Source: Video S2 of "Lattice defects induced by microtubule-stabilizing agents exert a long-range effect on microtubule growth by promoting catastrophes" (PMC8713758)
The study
The authors grow microtubules from purified tubulin on glass, without cells, and film them by TIRF microscopy. They use microtubule-stabilising drugs that favour different protofilament numbers in the stable seeds and during growth, and ask how the lattice behind a growing end relates to what that end does.

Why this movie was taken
A microtubule grown from a GMPCPP-stabilised seed (mostly 14 protofilaments) in 100 nM Fchitax-3, a fluorescent drug favouring 15/16, is cut with a pulsed 532 nm laser within a zone of drug accumulation. Tubulin is 15 µM with 3% rhodamine-tubulin; 20 nM mCherry-EB3, which marks growing ends, appears in the same channel (red). Imaging and cutting also bleach the signal. The opening frame is before ablation: # is the seed, + the plus end, SRS ("stable rescue site") the drug zone, and a lightning-like mark the laser target. What the yellow means is not stated. Later frames are after ablation, with a clock in seconds (last 177.6 s). The frame interval is not given here. Scale bar 2 µm.

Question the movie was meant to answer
How do the ends of the two microtubule pieces behave after a cut within the drug zone?

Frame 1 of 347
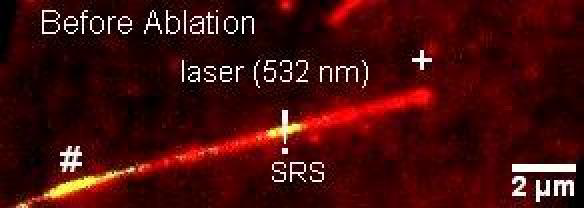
This is a single microtubule grown from purified tubulin, with no cell around it. αβ-tubulin dimers add to the plus end carrying GTP and hydrolyse it soon after joining, so a GTP-rich cap protects a shaft of mostly GDP-tubulin that is prone to fall apart. In other work, cutting a plain GDP shaft leaves a new plus end without its cap, which usually shrinks at once, while the new minus end is often more stable.

Here the polymer is intact. It extends from the GMPCPP seed (#) through the drug zone to a plus end about 4.5 µm beyond, whose slightly brighter tip probably carries EB3, as expected for a growing end, although one frame cannot prove growth. Fchitax-3 probably gives the second signal, strong at the seed and over roughly 1 µm at the SRS. Earlier work found that such drugs build up where growth at an end falters, then stabilise that stretch. The drug also favours 15 or 16 protofilaments, against mostly 14 in the seed, so the lattice may change along the shaft.

The laser will cut inside this zone, giving the seed-side piece a new plus end and the distal piece a new minus end. The test is whether drug-rich lattice lets these ends hold, shrink or regrow.

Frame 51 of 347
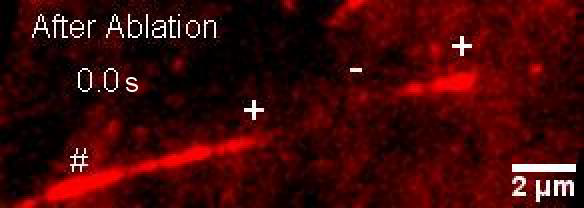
The laser has severed the microtubule, leaving a seed-anchored piece with a new plus end and a separate distal piece with a new minus end. The clock reads 0.0 s, so this is the starting state.

The seed-side piece is bright to about 1 µm short of the target and continues dimly to within about 0.5 µm. Its new plus end therefore probably still lies at the seed-proximal edge of the drug-rich lattice, and it has not collapsed toward the seed. The distal piece shows only about 2.5 µm of bright lattice, its near edge some 3.5 µm beyond the cut, but the printed minus sign stands about 1.5 µm nearer, over faint signal. Minus-end loss could explain part of the gap, although the pulses also bleach nearby lattice.

The old plus end sits about 1.5 µm farther out. It probably grew during the unrecorded interval, and its brightness fits retained EB3, although the freed piece could also have drifted. The second signal is absent, through bleaching or because that channel is not shown, so drug retention cannot be judged.

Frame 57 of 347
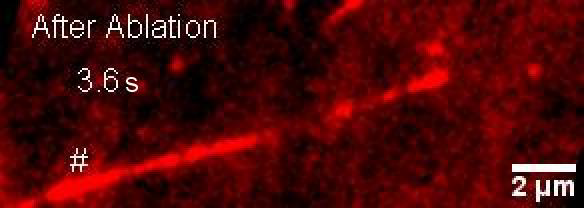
The seed-side piece is holding at its new plus end: through 3.6 s it stays at the same place, within about 0.2 µm. In the companion control without the drug, the same kind of cut strips more than 4 µm of seed-side lattice back to the seed within about 4 s, so an unprotected end would already be almost gone. Drug-rich lattice at the cut probably blocks that collapse, although so short a record could also catch a pause before shrinkage.

The freed piece moves. After about 1.8 s its old plus end shifts about 0.7 µm back toward the seed, and the speckles along its shaft shift by a similar amount, so the polymer is drifting or swinging as a unit rather than depolymerising. Its tip stays bright, consistent with EB3 still bound.

Lattice now shows closer to the cut, ending in a compact spot about 2.5 µm from the seed-side end. The control's freed piece carries a similar spot at its new minus end, so this one may mark that end. The wide gap noted at 0.0 s therefore probably reflected bleached lattice, or lattice lifted out of the thin TIRF layer, more than minus-end loss.

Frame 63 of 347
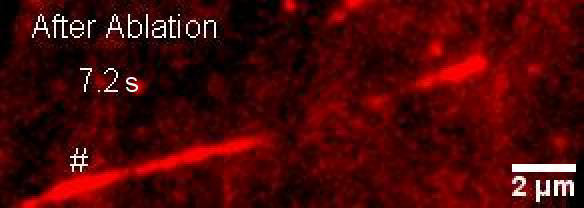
The seed-side piece still neither shrinks nor clearly regrows. By 7.2 s its new plus end has stayed within about 0.2 µm, whereas shrinkage at typical unprotected rates would have removed at least 1.4 µm. That strengthens the case for drug-rich lattice holding the cut end, although a pause remains possible. No distinct EB3-like bright tip has formed there, so growth has probably not resumed.

The freed piece stays in place until about 5.4 s, then slides outward along its axis. Its old plus end advances about 1.2 µm in 1.8 s, far too fast for tubulin addition at 15 µM. A speckle about 3.5 µm behind the tip moves equally far, so the polymer is translating, probably by diffusion or weak flow, while the seed stays fixed. The tip remains bright, consistent with retained EB3. The lattice nearer the cut fades, but bleaching or lifting from the surface could hide it, so the new minus end remains unresolved.

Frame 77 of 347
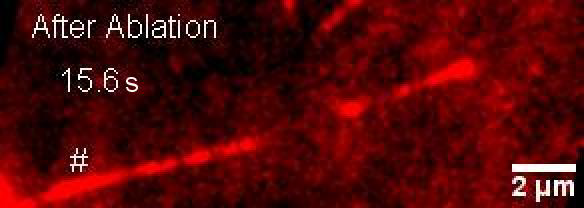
The seed-side piece continues to hold at its cut plus end, which stays within about 0.2 µm through 15.6 s. A typical unprotected end would by now have lost at least 3 µm, so a brief pause is less likely and lattice stabilised by Fchitax-3 more so. Faint signal flickers just beyond this end, but it neither advances steadily nor carries a distinct EB3-like tip, so regrowth is not established.

The freed piece jostles back toward the seed. A lattice speckle retreats about 0.8 µm, while the old plus end retreats only about 0.4 µm, so the distance between them rises from about 3.5 to 4 µm. If that speckle is fixed in the lattice, the plus end is adding tubulin at roughly 3 µm per minute, plausible for EB3-assisted growth and consistent with its bright tip. The speckle also brightens, perhaps because the lattice settles toward the glass or EB3 collects at a minus end, so the new minus end remains unresolved.

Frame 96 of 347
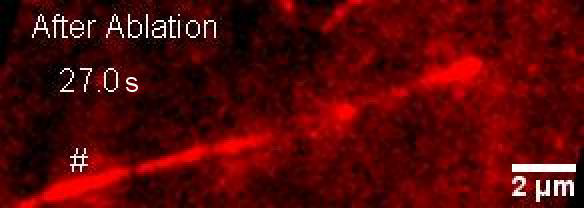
The seed-side piece has passed 27 s without collapsing, and its cut plus end neither shrinks nor grows. The dim last stretch of lattice becomes easier to see from about 20 s, so the bright part seems to reach about 0.5 µm farther. The outer limit of that dim stretch does not advance, however, and no EB3-like tip forms. The end therefore probably still lies where it lay at first, at the seed-proximal edge of the drug zone. In other work, Fchitax-3 zones check both growth and shortening of an end [PMC9948759], which fits this long hold without a growing cap.

The freed piece has settled: its speckle stays within about 0.2 µm while its old plus end creeps outward, widening their separation from about 3.9 to 4.3 µm. This roughly 2 µm per minute supports continued plus-end growth, with EB3 probably marking the bright tip. The speckle does not retreat toward that tip, so if it marks the new minus end, that end is holding; faint signal nearer the cut leaves this uncertain.

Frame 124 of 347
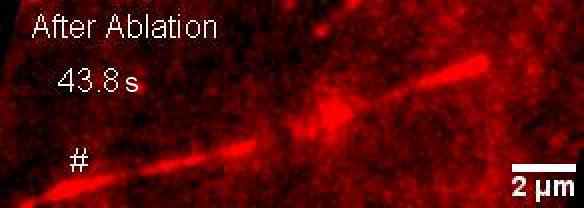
The seed-side piece still resists collapse and is not regrowing. Through 43.8 s the visible length of its cut end fluctuates by about 0.3 to 0.5 µm as dim lattice comes and goes, but its faint outer limit keeps its place and no EB3-like tip forms. Drug-stabilised lattice remains the best explanation for this hold.

The freed piece slips slightly toward the seed at about 29 s and then keeps growing at its old plus end. From 32.4 s a shaft speckle stays put while the tip advances about 0.4 µm, roughly 2 µm per minute, and remains bright, as expected if EB3 is bound there.

The spot near the cut has moved into a faint haze and become a diffuse patch about 1 µm wide, with fainter signal reaching toward the cut. That is too broad for a single microtubule end. A similar haze gathers at the cut in the companion movies, faintly without the drug and strongly when the cut lies outside the drug zone, so part of it may be tubulin or EB3 collecting where the laser struck; a loose minus-end segment could add to it. The patch therefore no longer marks the minus end reliably, though no steady retreat is visible.

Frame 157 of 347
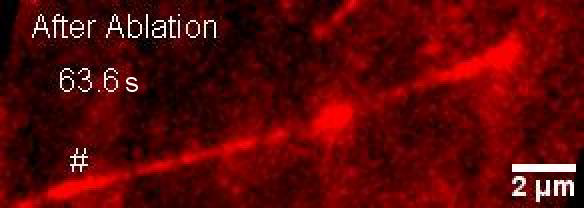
The seed-side piece resumes growth from its cut plus end without first shrinking back, then loses its growing cap. A distinct EB3-like spot appears at about 46 s, exactly where the dim end had been holding, and its front advances about 0.6 µm by 61 s. That is roughly 2.3 µm per minute, close to the pace of the old plus end. The spot's sudden arrival fits EB3 binding an end already there rather than fast extension. Drug-rich lattice probably preserved an end on which a new GTP cap could form. At about 63 s the spot is gone and the advance stops, leaving dimmer lattice that ends about 0.3 to 0.4 µm farther out than before the bout. The cap has probably been lost after less than 20 s, without an immediate collapse.

The freed piece grows steadily at its old plus end, gaining about 1.1 µm; about 0.2 µm of this is outward drift of the whole piece, so growth is near 2.5 µm per minute. Its tip flares at 63.6 s, perhaps an uneven or swinging end, though one frame cannot tell. The patch shows no retreat, but still cannot identify the new minus end.

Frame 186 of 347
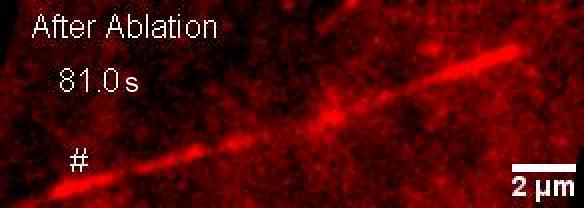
The seed-side piece now loses the lattice it had just added and returns to its holding point. From 64 to 78 s its cut plus end sits about 0.3 to 0.4 µm beyond that point, with brief spots at 66.6 and 69.6 s but no lasting EB3-like tip or advance. Between 78 and 79.2 s this extension disappears, and the end again lies at the seed-proximal edge of the drug zone, where it stays through 81 s. This fits a short catastrophe: the new lattice falls away quickly, as GDP-lattice does once its cap is gone, and the older drug-rich lattice stops the loss.

The freed piece does not shrink. At 78.6 s its old plus end jumps about 0.4 µm toward the seed, but a speckle on the shaft jumps about as far, so the whole polymer slides. Measured from that speckle, its plus end has kept growing, by about 0.5 µm since 63 s.

The patch dims at the same moment. Its outer edge moves with the freed piece while its inner edge stays, so part of it is probably attached to that piece's minus-end region. The simultaneous slip could mean that the two cut ends had been touching or entangled, but this is a guess.

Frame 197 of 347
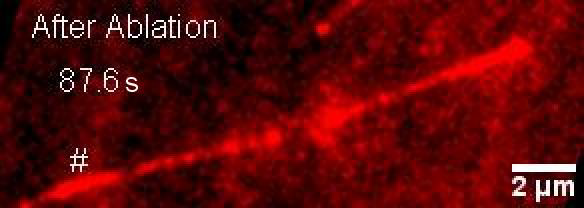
The freed piece continues to grow at its old plus end. Its tip advances by about 0.35 µm (roughly 3 µm per minute) while a speckle on its shaft stays put, so this is tubulin addition and not drift. The tip also regains its bright, broad form, as expected if EB3 is binding a fuller GTP cap.

The seed-side piece starts a second attempt at growth. Its cut plus end holds at the edge of the drug zone until about 86 s, then a compact EB3-like spot appears there within 2 s, about where the first spot appeared at 46 s. Such rapid brightening is too fast for lattice extension, so EB3 has probably bound an end that was already present and has begun to rebuild a GTP cap. The repeated starting place is what a stable rescue site would give: shrinkage stops there and growth restarts from there.

The patch tightens, spreads sideways and briefly forms two lobes within seconds, yet keeps its place overall. That favours a loose, mobile cluster or frayed segment over a retreating minus end.

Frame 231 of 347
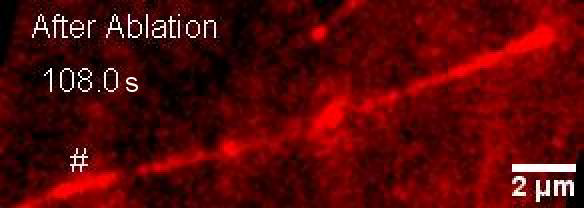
The seed-side piece completes a second short bout of growth and catastrophe. An EB3-like spot sits at its cut plus end from 87.6 s, and its front creeps outward by roughly 0.4 to 0.5 µm by 100 s. From about 101 s the front slips back, and between 102.6 and 103.8 s the spot vanishes; the authors print an asterisk over this end at 103.8 s, though its meaning is not given. By 105 s the end is back at the seed-proximal edge of the drug zone. A loss of about 0.5 µm within a few seconds is in the range of shrinkage after cap loss. The bright shaft now ends near a speckle farther back, but dim lattice continues past it, so shrinkage has stopped at the drug zone and not run deeper. As after the first bout, the newly added lattice is lost and the older lattice survives.

The freed piece keeps growing, adding about 1 µm (some 2.5 µm per minute) behind a bright tip. At 97.2 s the authors mark its minus end over the near side of the patch. The patch reshapes but stays put, with no minus-end retreat visible.

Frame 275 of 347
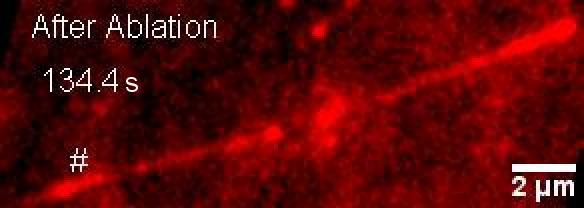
The seed-side piece holds at the drug zone again and then begins a third bout of growth. From 105 to about 129 s its cut plus end stays dim near the same place, while the bright part of the shaft behind it flickers in length. From 130 s an EB3-like spot builds up over about 3 s at the position where both earlier spots began, and by 134.4 s its front is edging outward. The wait of about 27 s since the last cap was lost resembles the 23 s or so before the second bout. An end on drug-rich lattice therefore seems slow to rebuild a GTP cap, but able to do so repeatedly.

The freed piece grows to about 125 s (roughly 2.3 µm per minute) behind a bright plus end. Its tip then nearly stops, about 0.2 µm inside the image border. A shaft speckle drifts toward the seed at the same time, so slow growth is probably masked by the piece sliding back.

The patch stays beside the cut. The shaft next to it dims at times and is clear only from about 1 µm beyond it after 121.2 s. The minus end could have lost lattice there, but the shaft could simply have dimmed or lifted.

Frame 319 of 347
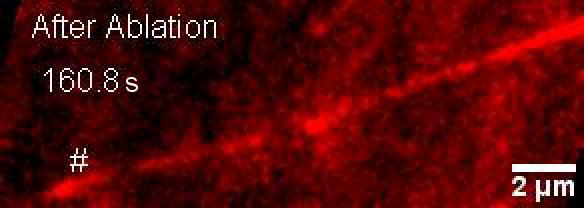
The seed-side piece makes its longest extension yet and then loses it. The EB3-like spot at its cut plus end advances about 0.4 to 0.5 µm by 143 s, roughly 2.2 µm per minute, the pace of the first bout. It goes on outward until bright signal joins it to the patch at about 147 to 158 s. The patch's near side also spreads about 0.6 µm toward the seed, so the exact front is lost. Between 159 and 160.8 s the bright signal at the cut end disappears, and the shaft again fades out at the seed-proximal edge of the drug zone. The compact spot farther out at 160.8 s belongs to the patch. A third catastrophe, stopped at the same site, is the simplest reading.

The spread of the patch toward the seed could include slow minus-end growth of the freed piece, but its loose outline does not prove it.

The freed piece's shaft meets the patch again at 138.6 s, so lasting minus-end loss is unlikely. Its old plus end stays just inside the image border until about 148 s and then moves out of view by about 155 s, still bright, so no catastrophe is seen at that end.

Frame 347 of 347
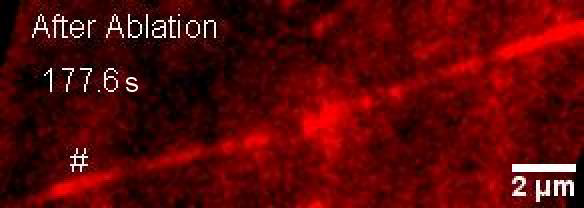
Neither piece collapses before the record ends. From 160.8 to 177.6 s the seed-side piece holds at the place to which it fell back after each bout, the seed-proximal edge of the drug zone, within about 0.2 µm; an unprotected end would have lost at least 3 µm. No EB3-like spot has formed there, so the end is paused, as it was for 20 s or more before each earlier bout. Drug-rich lattice at the cut remains the likely reason, although the drug itself is not visible here.

The patch spreads, sends up a side arm around 169 to 172 s and contracts again in place, as a tethered cluster or frayed segment might. The freed piece's shaft still runs close to it, broken into speckles at the last moment, so no minus-end retreat is evident. Its plus end remains out of view. The broad bright stretch near the image edge stays fixed, so it is not a travelling EB3 comet. It is probably lattice added since the cut, which has been imaged for less time and so is less bleached, though overlapping lattice could look similar.

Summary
Αβ-tubulin adds to a microtubule's plus end and soon hydrolyses its GTP, leaving a GTP cap over a GDP shaft that is prone to collapse. Here a single microtubule, grown from a GMPCPP seed, was cut within a zone of Fchitax-3 accumulation.

The seed-side piece never collapses. Its new plus end holds at the seed-proximal edge of the drug zone for about 45 s, then makes three short bouts of growth behind an EB3-like spot (about 46 to 63, 87 to 103 and 130 to 160 s). Each starts at nearly the same place, adds roughly 0.5 to 0.9 µm at a little over 2 µm per minute where it could be timed, and ends when EB3 is lost. The end then falls back to that place, at once in the later bouts but after a pause of about 15 s in the first, and holds again, to the last frame at 177.6 s.

The freed piece drifts until about 16 s and then mostly settles. Its old plus end grows at 2 to 2.5 µm per minute, measured against its own shaft, until about 125 s, and leaves view at about 148 to 155 s. An apparent setback at 78.6 s is the whole piece sliding. A bright patch obscures its new minus end.

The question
Largely answered. The new plus end is protected: it pauses, regrows and repeatedly undergoes catastrophe, but each loss stops at the drug zone (growth in frames 127 to 155, 195 to 222 and 268 to 317). That is how a stable rescue site is expected to act; in other work, such sites cause repeated rescues [PMC9948759]. In the companion control without the drug, a cut strips the seed-side piece back to its seed within about 4 s. The old plus end on the freed piece grows without a visible catastrophe while in view. The new minus end shows no steady retreat, but it is never clearly resolved. This is one microtubule and the drug is not visible after the cut, so the drug's role is inferred from place and comparison.

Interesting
1. The two plus ends share the same solution, yet the one on the drug zone fails after each short bout while the other grows on. In the companion movie cut before the zone, the freed piece carries the zone, and its plus end does undergo catastrophe at about 67 s, losing some 3 µm before stopping close beyond it. Perturbed lattice in the zone may weaken the end growing from it; taxanes are reported to cause holes by promoting switches in protofilament number [PMC9948759]. Laser damage, or chance, could also contribute. Moderate confidence in the contrast, low in the cause. Many cuts on either side of drug zones, scored for catastrophe, would test this.

2. The cut end waits about 45, 23 and 27 s before EB3 returns, each time at the same spot. An end stabilised by the drug may resist loss without readily rebuilding a GTP cap. Moderate confidence in the pauses, low in the reason. Varying tubulin and drug concentration, and following drug loss from the site, would help.

3. The patch forms by about 44 s, some 1.5 µm beyond the cut. Its outer edge moves with the freed piece at 78.6 s, and similar haze gathers at the cut in both companion movies. It could be frayed minus-end lattice, a tubulin–EB3 cluster, or material collecting where the laser struck. Identity: low confidence. Imaging EB3 and tubulin in separate channels, with label-free interference imaging, would distinguish these.

